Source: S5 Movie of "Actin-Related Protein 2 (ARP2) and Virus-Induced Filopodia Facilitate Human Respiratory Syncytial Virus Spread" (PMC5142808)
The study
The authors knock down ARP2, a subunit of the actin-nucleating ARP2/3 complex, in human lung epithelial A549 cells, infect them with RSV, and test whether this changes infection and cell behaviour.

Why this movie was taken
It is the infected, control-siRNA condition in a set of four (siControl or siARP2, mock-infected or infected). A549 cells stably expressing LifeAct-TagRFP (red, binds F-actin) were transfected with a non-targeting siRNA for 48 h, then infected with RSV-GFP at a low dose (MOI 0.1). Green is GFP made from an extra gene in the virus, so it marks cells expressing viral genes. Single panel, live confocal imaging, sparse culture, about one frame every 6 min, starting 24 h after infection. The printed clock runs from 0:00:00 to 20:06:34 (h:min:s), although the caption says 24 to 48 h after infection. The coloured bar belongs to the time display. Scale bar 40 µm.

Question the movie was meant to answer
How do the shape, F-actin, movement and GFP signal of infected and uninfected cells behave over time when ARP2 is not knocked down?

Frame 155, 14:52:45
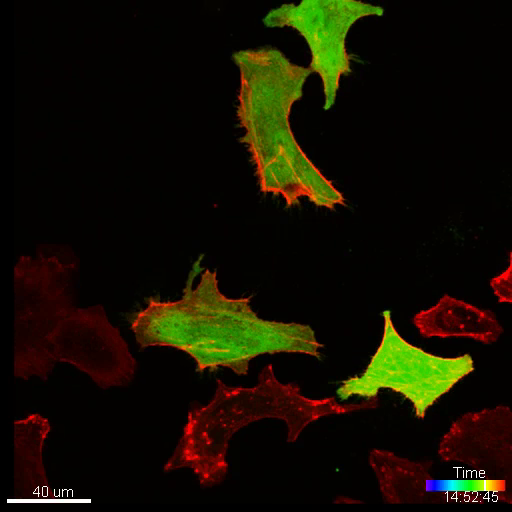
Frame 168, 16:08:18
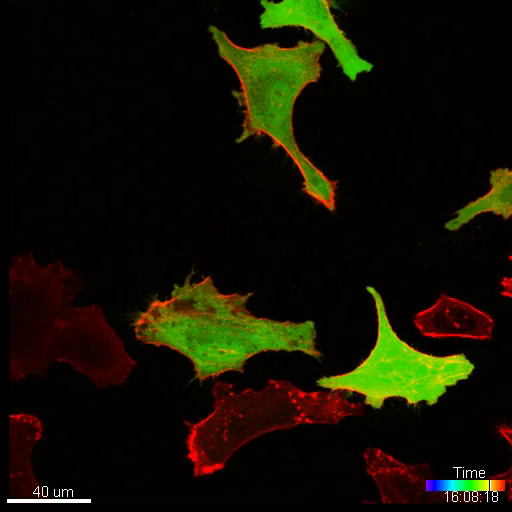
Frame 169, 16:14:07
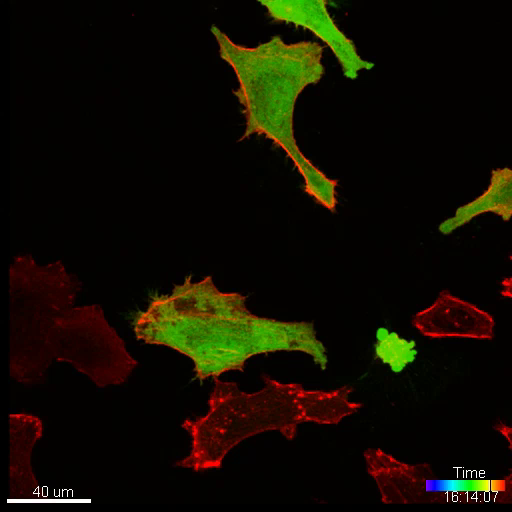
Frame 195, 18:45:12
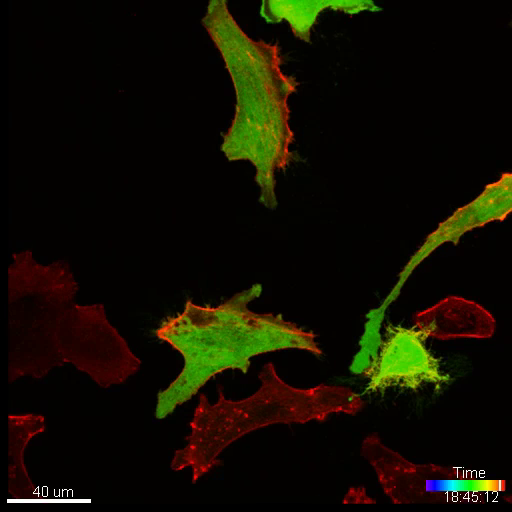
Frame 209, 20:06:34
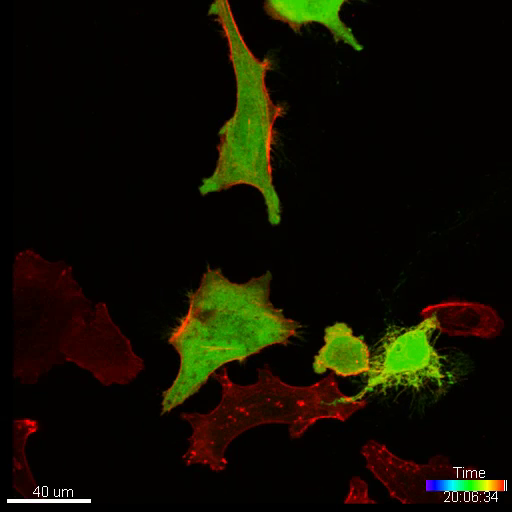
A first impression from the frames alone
A flat infected cell collapses within one interval into a blebbing ball, stops blebbing and partly respreads. Frames: at 16:08 the cell is spread over about 70 µm with concave edges pinned at corners and a long thin upper process that had lengthened for about 3 h. At 16:14 every attachment is lost and it is a ball about 20 µm wide covered in GFP-filled, LifeAct-poor blebs. Blebs are gone by 16:31, a smooth LifeAct-rich cortex follows, and by 17:53 the cell is respreading with its GFP retained and no division. Established: blebs form where membrane lifts off the cortex and end when cortical actin reassembles. Inference: tension in an over-anchored cell may have exceeded its adhesions, or a death programme began and was survived. Mitotic entry fits poorly because the blebbing loss of spread was so abrupt.

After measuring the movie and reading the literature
An infected cell snaps round, then partly re-spreads
A flat virus-infected lung cell pulled in within six minutes to a bubbling ball, kept fine threads on its old footprint and spread again to about half its size; six infected cells in two films collapsed this fast, three of them partly re-spread afterwards and three were seen to burst or break up, so lasting recovery is not shown.

What cannot be tested comes first: these movies have no marker of adhesion, myosin, calcium, DNA or death, and the mock fields hold too few cells for a rate. The cause, and any link to infection, remain inference.

The event is real. A strongly GFP-positive cell shrank from 1383 to 258 µm² between two consecutive frames. Its neighbours neither moved nor changed brightness, so it is not a splice, drift or focus jump. GFP-filled, LifeAct-poor blebs covered the ball and were gone within three frames. The cell then respread to about half its former area, undivided, and was intact 3.9 h later when the movie ended.

Several details of the first reading fail. A tether and a fan of faint fibres remained on the old footprint, so attachment was not wholly lost. That fan brightened with time, so some of it may be new growth or focus. LifeAct at the rim recovered, but the whole ball brightened too, and the rim never exceeded the core. LifeAct had fallen before the collapse, which does not support a build-up of contractile actin. Speed does not exclude mitosis: a mock cell lost 54% of its area in one interval and then divided. Only the outcome argues against mitosis.

Counts: six GFP-positive cells collapsed in one interval, two here and four in S1. Five blebbed early, three partly respread, and three were seen to lyse or break up. Blebs, respreading and lysis all in order were seen in one of six. No GFP-positive collapse was found in S6 or S12, and no blebbing collapse in mock S3 or S4, on sampled frames. A GFP-negative cell in S12 lost 67% in one interval, which speaks against specificity for infection.

The likeliest account is recoil when adhesions fail, then ordinary cortical repair and respreading over retained fibres. Whether the target survived is unknown.

The passages read in the source paper, and its Figs 7 and 9, describe filopodia, motility and spread but no collapse; its other figures were not opened. Contraction, blebbing and respreading are known in vaccinia infection, and called common in viral cytopathic effect; rounding with retraction fibres is known in detached HeLa cells. What is left as new is a case in late RSV infection. A practical caution, also inference, is that leftover fibres might be counted as filopodia in fixed cells.

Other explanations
1. Death programme as the cause, with a pause (35%; overlaps). For: 3 of 6 collapsed cells lysed or broke up. Against: target blebs resolved and it respread for 3.9 h. No death reporter.
2. Mitotic entry, arrest or slippage (7%). The first reader's argument from abruptness fails: a mock S3 cell lost 54% in one 5 min 42 s interval and divided 7-8 frames later. Against in the target: 81% loss, large blebs, one body after 40 frames. No DNA marker.
3. Phototoxicity (15% as a contributor). No blebbing collapse in two mock movies of few cells; mock cells have no GFP to excite. Not excluded; no light-dose control.
4. RSV-specific contraction (15%). For: six GFP-positive collapses. Against: a GFP-negative collapse in S12, though GFP-negative does not prove uninfected; none in S6 or in the green cells of S12.
5. Mechanical trigger by the touching red neighbour (10%). Contact also present for several frames without effect.
6. Splice, drift or focus artefact (<2%).
Percentages are judgements and overlap.

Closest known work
Nearest, opened in passages: PMC5425256. Vaccinia F11 makes infected cells contract and bleb through RhoC-ROCK, then respread; it says contraction and blebbing are common in viral cytopathic effect. Same: infected-cell contraction, blebs, respreading. Differs: another virus, early infection, slow population time course.
PMC10165398, opened in passages: HeLa cells partly detached with Accutase round by ROCK/myosin, leave retraction fibres and can respread. Same: interphase rounding with fibres. Differs: enzyme trigger, slow, designed to avoid blebbing, no virus.
Left as new: only the case, one-interval collapse and partial respreading late in RSV infection.
Not opened, search openings only: PMC8321853 (RSV raises RhoA and phospho-myosin, large focal adhesions, reversed by ROCK inhibition), PMC7817837 (cortex reassembly in blebs), PMC9194532 (necroptosis in RSV-infected airway cells).

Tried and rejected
A one-interval area-loss detector missed the target at 168→169, as its mask merged with a neighbour, and S1 85→86 and 132→133. It caught the S5 upper cell, two S1 collapses and the S3 mitosis, but also fired on debris, moving cells, the focus dip at S5 frame 137 and an S3 brightness dip (240→241, shown to be an artefact). It is not used for rates, and its silence in S6 is weak evidence. GFP loss as a leak test was dropped because the display is compressed. Splice or stage jump rejected. Speed as an argument against mitosis rejected. Rim LifeAct as proof of tension before collapse rejected: it fell. A general 'pre-lytic stage' claim was narrowed after counting.

